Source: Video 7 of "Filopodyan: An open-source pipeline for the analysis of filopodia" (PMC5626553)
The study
The authors built image-analysis software that outlines cells, tracks filopodia (thin, finger-like protrusions) and measures fluorescence at their tips and bases. They apply it to growth cones of Xenopus laevis retinal ganglion cell axons, cultured from embryonic eye explants, to study the actin regulators ENA and VASP.

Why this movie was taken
It is a small crop of the edge of one growth cone expressing mNeonGreen-VASP (cyan) and, as membrane marker, GAP-RFP (red; colours inferred from the paper's figures). Left panel: both channels merged; right panel: the cyan channel alone. The magenta line appears to be the cell boundary drawn by the software; the small yellow box labelled 1 is probably a tracked base or predicted base position, but no legend confirms this. Single-plane HILO illumination, 100x objective, one image every 2 s; the printed clock (read as min:s) runs from 00:00 to 01:06. The scale bar length is not stated.

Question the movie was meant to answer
Where is VASP along the growth cone edge over time, and how does its distribution relate to any filopodium formation there?

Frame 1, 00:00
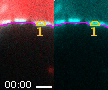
The system is the leading edge of a retinal ganglion cell growth cone, the motile axon tip that explores its surroundings with sheet-like lamellipodia and finger-like filopodia. Behind the membrane, branched actin filaments push the sheet forward, and bundled parallel filaments support filopodia. VASP, a tetramer, binds growing barbed ends and actin monomers; in work on purified proteins it speeds elongation, slows capping and can cluster filaments. It is recruited to the membrane by partners such as lamellipodin. A local VASP cluster could therefore seed a filopodium, or simply mark an advancing stretch of lamellipodium, and following VASP before and during any protrusion can help separate these.

At this moment the growth cone has a smooth, very slightly indented edge with no filopodium crossing the outline, yet VASP is already unevenly distributed. It is concentrated in short patches hugging the membrane, separated by a depleted stretch, over a dimmer pool in the cytoplasm. The strongest patch lies across that depleted stretch from the tracked site, which has a weaker enrichment partly hidden by the overlay. The patches probably mark places rich in growing barbed ends, but actin is unlabelled, and one frame cannot show whether they are stable, moving or about to build a filopodium.

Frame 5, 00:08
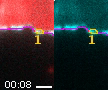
The growth cone is advancing as a sheet, and the advance is uneven in a way that only partly matches VASP. The margin has moved outward while a membrane-marked speck outside the cell stayed put, so this is real protrusion rather than drift. The tracked site and the margin beyond it moved farthest and the main VASP patch somewhat less. The VASP-poor gap between them held its position for about 4 s, then followed more slowly, leaving a shallow notch; yet another bright patch, at the far end of the view, gained no more ground than the gap did. A faint VASP band now lies along the notch, possibly the start of local recruitment, though it is near the noise.

The main patch stays at the moving membrane, becoming less intense and spreading slightly away from the tracked site. This fits VASP exchanging or redistributing while remaining near growing barbed ends, where it probably speeds elongation. The correlation does not prove cause: VASP could simply follow sites where actin is already pushing.

No filopodium has formed; the step beside the tracked site comes from the lagging gap, so VASP here so far accompanies lamellipodial advance.

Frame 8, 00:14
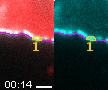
The growth cone has recruited VASP to the stretch of membrane that was lagging, and that stretch has caught up. The faint band in the notch was therefore probably the start of real recruitment: by 00:10 it had become a distinct patch as the notch levelled with its neighbour, and by 00:14 it forms a strong, slanting band reaching the tracked site. The faint signal came just before the catch-up, but most of the gain coincided with it, so cause and consequence remain unresolved. VASP may have bound newly available barbed ends and helped them elongate, or simply followed renewed actin assembly.

The link between VASP level and speed is looser than the last interval suggested. The margin just beyond the tracked site advanced strongly while its VASP faded after 00:10, whereas the brighter margin on the other side advanced less. Actin supply, membrane load or retrograde flow could set these differences.

The tracked site keeps moving outward with the sheet, and no filopodium has emerged.

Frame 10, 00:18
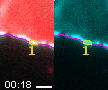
The growth cone keeps pushing its sheet outward, while VASP is redistributed along the margin. The band beside the tracked site stays at the moving membrane, but it shifts sideways as well as outward and spreads into the former notch, where protrusion is now strong and the step is smoothing into a gentle slope. The tracked site keeps its VASP and shifts the same way. This may be real lateral drift, as obliquely growing filaments carry barbed ends along the edge. Alternatively, the slanted membrane may simply be advancing along its own normal, or VASP may be turning over, gained on one side and lost on the other.

Farther along, the continuous patch seen at 00:14 breaks up: its nearer part loses VASP by 00:16–00:18, while its far end stays bright. The membrane stalls by 00:18 under both the bright far end and the depleted stretch next to it, so VASP does not by itself keep the edge moving. Beyond the tracked site, where VASP had faded, a small spot reappears by 00:18 while the edge advances. VASP thus tracks protrusion in some places and not in others, which leaves causation unsettled. No filopodium has formed.

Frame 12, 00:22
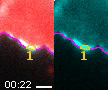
The growth cone is now focusing its advance around the tracked site, turning an evenly moving sheet into a local bulge. The tracked site pushes outward in both 2 s steps while its flanks fall behind: the far margin beyond the VASP band stalls until 00:20 and then retracts slightly, and the stretch on the other side stops after 00:20, leaving a shallow notch.

VASP follows this contrast. It disappears from the retracting margin and fades at the new notch, while the main band becomes shorter and steeper, stays bright and merges with the tracked site. The band and the site draw closer, which could reflect filament ends converging, or just VASP loss from the flanks. Farther beyond the notch, however, the edge advances while VASP dims, so high VASP is not required for protrusion.

Faint VASP signal also extends just past the outline at the bulge, perhaps thin membrane the software missed. This may be an early filopodium, but the bulge is still broad and could remain a lamellipodial lobe.

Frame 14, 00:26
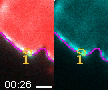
The growth cone is no longer confining its advance to the tracked site: the flank that had lost VASP and retracted slightly resumes protrusion, mainly after 00:24. VASP returns there, weakly at 00:24 and then as a continuous strip from the tracked site along the straightened margin by 00:26. The focusing described earlier was therefore transient on that side. Meanwhile the main band thins and dims, so VASP may have redistributed along the edge or exchanged with the cytoplasm, bound to newly available barbed ends.

On the other side, the notch deepens because its VASP-poor membrane barely advances while both neighbours push outward. VASP strengthens on the lobe beyond it, again accompanying protrusion. Weak actin assembly or stronger retrograde flow could hold the notch back.

The bulge keeps VASP at its foremost corner, with faint signal still just past the outline. The corner is now sharper, but broad membrane backs it, so a filopodium remains only a possibility.

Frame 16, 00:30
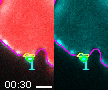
The growth cone appears to be starting a filopodium at the tracked site, from a VASP focus already there. This focus strengthens just past the old outline by 00:28, and by 00:30 it sits at the front of a short protrusion, ahead of the flatter membrane. The changed overlay probably means the software now separates a tip from its base. The faint signal noted since 00:22 thus looks like an early stage, though the protrusion is still stubby and the overlay hides much of it.

Along the flank, the continuous VASP strip breaks up into separate patches, the brighter one farther from the site, while membrane between them keeps advancing. VASP may be clustering filament ends or simply leaving the gaps. These patches have produced no protrusions, so clustering alone is not sufficient so far.

The notch stays in place as its neighbours advance. The lobe beyond it moves outward despite weakening VASP, again separating VASP level from speed.

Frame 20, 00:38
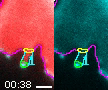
The growth cone has now built a recognizable filopodium at the tracked site, confirming what looked like its start at 00:30. VASP stays concentrated at the tip while a dim, membrane-marked shaft opens behind it, as expected if VASP rides on bundled barbed ends and speeds their elongation. The tip advances steadily, slightly less in the last step. From 00:34 the base and adjacent sheet also recede, so the filopodium lengthens at both ends. Local loss of branched actin or stronger retrograde flow could draw the sheet back, leaving the bundle exposed. The tip drifts sideways over a nearly fixed base, tilting the shaft.

The nearer flank patch condenses into a spot by 00:34 and slides the same way as the tip, but about twice as fast. It caps a small point on the margin, which gains no further ground while its VASP dims, so a condensed VASP spot can top a protrusion without producing a filopodium.

At the far flank and on the lobe beyond the notch, the margin keeps advancing with VASP along it, so the sheet's retreat is local.

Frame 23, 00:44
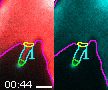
The filopodium keeps lengthening, but now mainly because the sheet withdraws from its base rather than because its tip grows. The base holds until 00:40 and then recedes sharply by 00:42, while the tip gains almost no ground outward over the whole interval. VASP still caps the tip but is dimmer, sitting just beyond an outline that misses the thinnest membrane. Fewer or slower-growing barbed ends could explain both the stall and the loss, as could VASP turnover; a tip tilting out of the thin illumination would dim it too, whereas bleaching is unlikely because the cytoplasmic VASP does not dim.

The tip again swings sideways over a nearly fixed base, and the VASP-capped point on the flank slides the same way, faster than the tip, fading as it reaches the edge of view. Lateral flow of the actin network could carry both, though not as one rigid sheet.

Retreat spreads from the base and notch to the near side of the lobe, whose VASP-depleted membrane draws back. The lobe's VASP-bearing front advances until 00:42, then stalls as its VASP drops. Stronger retrograde flow or reduced branched-actin assembly remain plausible causes.

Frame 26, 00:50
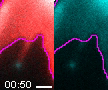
The growth cone is now pulling back its sheet along the whole visible margin, leaving the filopodium more exposed. The notch recedes at every step, the far flank mostly between 00:46 and 00:48, and the lobe, whose front had stalled by 00:44, also draws back with its VASP gone from the edge. Retreat is therefore no longer local: retrograde flow or contraction probably outpaces actin assembly, with little VASP left along this edge.

The filopodium persists: by 00:50 its dim membrane shaft still joins the sheet to a VASP focus, even though the software no longer outlines it. The base recedes until 00:48, then roughly holds, while the tip stays nearly in place, drifting only slightly sideways. The extra length thus comes from the sheet's withdrawal. VASP remains at a stalled tip, so its presence is not sufficient for growth. The stationary tip could reflect adhesion, or slow assembly balancing retrograde flow. The VASP focus grows weaker and also broader; spreading points to the tip leaving focus, with some true VASP loss probably on top. The cytoplasmic VASP keeps its brightness, so bleaching explains little.

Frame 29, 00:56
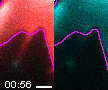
The growth cone continues to withdraw its sheet, and the filopodium remains as the structure that resists retreat. The notch recedes at every step, while the filopodium's base lags at first and then falls back faster, especially after 00:54. The lobe narrows too, although faint membrane beyond its outline means some of it is only thinning.

The tip scarcely yields, drifting sideways and only slightly inward, so the dim membrane shaft lengthens by about a fifth as its base is withdrawn and tilts further. A bundle held by adhesion, or assembly nearly matching retrograde flow, would explain this. VASP at the tip falls to about 40% by 00:54 and then partly recovers at 00:56, when the membrane near the tip brightens too. A dip shared by both markers suggests that the tip moved in and out of focus, so only part of the drop need be VASP leaving. The tip shows no outward growth, which fits few growing barbed ends.

Deep in the sheet, VASP brightens on the side toward the far flank but dims on the other side, so the retracting growth cone is shifting or thickening unevenly. The membrane marker is too bright there to show whether membrane rises with it.

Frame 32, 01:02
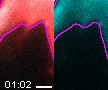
The growth cone keeps drawing in its sheet, and the filopodium's VASP cap is now almost gone. Tip VASP halves by 00:58 and is barely above background by 01:02, whereas the membrane shaft stays visible until 01:00 before blurring. The VASP spot also spreads to nearly one and a half times its width at 00:58, and the outer shaft widens at about the same time, so the outer end of the filopodium is probably lifting out of the thin illumination. The VASP loss still looks larger than the shaft's, which would fit few growing barbed ends at the tip, but this order is uncertain. Bleaching is unlikely because VASP in the sheet does not dim.

The notch and filopodium base recede at every step, and the lobe continues to pull back. The tip no longer holds its ground: between 00:56 and 01:00 it is pulled inward almost as fast as the base while drifting sideways, perhaps as adhesion weakens or retrograde flow outpaces assembly. The far flank withdraws mainly between 00:58 and 01:00, then its outline partly returns without clear VASP recruitment. VASP and membrane rise together behind the base, favouring thickening.

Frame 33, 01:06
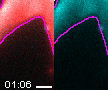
The growth cone has lost its filopodium as a recognizable structure by 01:06, 4 s after the previous image. The small projection of the sheet at its base has been drawn in, the notch has receded further and the two now form one smooth, slanting margin. Only diffuse membrane signal remains where the blurred shaft lay, and no VASP focus marks a tip. The shaft probably collapsed or was absorbed into the sheet, but it could have lifted out of the thin illumination.

Withdrawal is now uneven: the lobe still narrows, while the far flank holds or edges slightly outward without a clear VASP band. A faint VASP spot lies on the lobe's side facing the notch, too weak to call a new initiation site.

Across the movie, VASP gathered before the filopodium emerged and capped it as it grew. It then dimmed after the tip stalled, apparently ahead of the shaft, though both were blurring. This fits VASP supporting initiation and elongation, but other VASP patches and the stalled tip show that its presence alone was not enough.

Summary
A growth cone's edge balances actin assembly, which pushes membrane outward, against retrograde flow and contraction, which draw it back. VASP joins growing barbed ends and, in purified systems, speeds elongation and slows capping. Here VASP was patchy along a smooth edge at 00:00. The sheet advanced until about 00:18 while its VASP patches faded, spread and reappeared. Around 00:22 the tracked site bulged, with VASP reaching just past the outline. By 00:30 a VASP focus fronted a stubby protrusion, which by 00:38 was a filopodium with a VASP-capped tip and dim membrane shaft. After about 00:38 the tip gained almost no further ground outward. The sheet began receding locally around 00:34, while the far flank and lobe advanced until about 00:42, and it receded along the whole visible margin by 00:50, exposing more shaft. The tip itself was pulled inward from about 00:56, its VASP dwindled and blurred by 00:58–01:02, and the filopodium was no longer recognizable at 01:06. Local actin assembly probably lost ground to flow or contraction, though neither was labelled.

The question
The movie answers the localization question clearly, and the link to filopodium formation only partly. VASP occupied changing patches along the advancing margin (00:00–00:18), was already enriched at the tracked site, became a focus as protrusion began (00:22–00:30), then stayed at the tip (00:38–00:50), dimming after the tip stalled. VASP enrichment therefore preceded and accompanied this filopodium. The related protein Ena likewise accumulates before tips emerge in these growth cones, peaking about 2 s earlier (PMC11006392). Other patches made no lasting filopodium; one capped a small point on the flank (00:34–00:40) that went no further, so enrichment alone was insufficient. Local VASP level also matched local edge speed only loosely. One event without perturbation cannot show that VASP caused initiation, and overlays and unlabelled actin obscure the transition from sheet to filopodium.

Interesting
First, most of the filopodium's length after 00:40 came from sheet withdrawal around a nearly stationary tip. Adhesion, or assembly balancing retrograde flow, could hold the tip until about 00:56. I am confident of the geometry but not the mechanism; actin speckles plus an adhesion marker would separate these.

Second, the tip and a VASP-capped point on the flank drifted the same way along the edge (00:34–00:42), the flank point about twice as fast, while the filopodium's base stayed nearly fixed sideways. Movement of the whole growth cone therefore does not explain it; lateral actin flow that differs along the edge, or growth at an angle, could. Confidence in the drift is good; track actin speckles in a wider field.

Third, tip VASP fell proportionally more than the membrane shaft (00:50–01:00), so losing VASP might destabilize the filopodium, or both might follow stalled assembly. Confidence in this order is low to moderate: the VASP spot and outer shaft broadened together, and both dipped at 00:54 and partly recovered at 00:56, which points to defocus. Bleaching is unlikely because cytoplasmic VASP did not dim. Volumetric imaging with an actin label and acute displacement of VASP from tips, compared across many filopodia, would test causality.

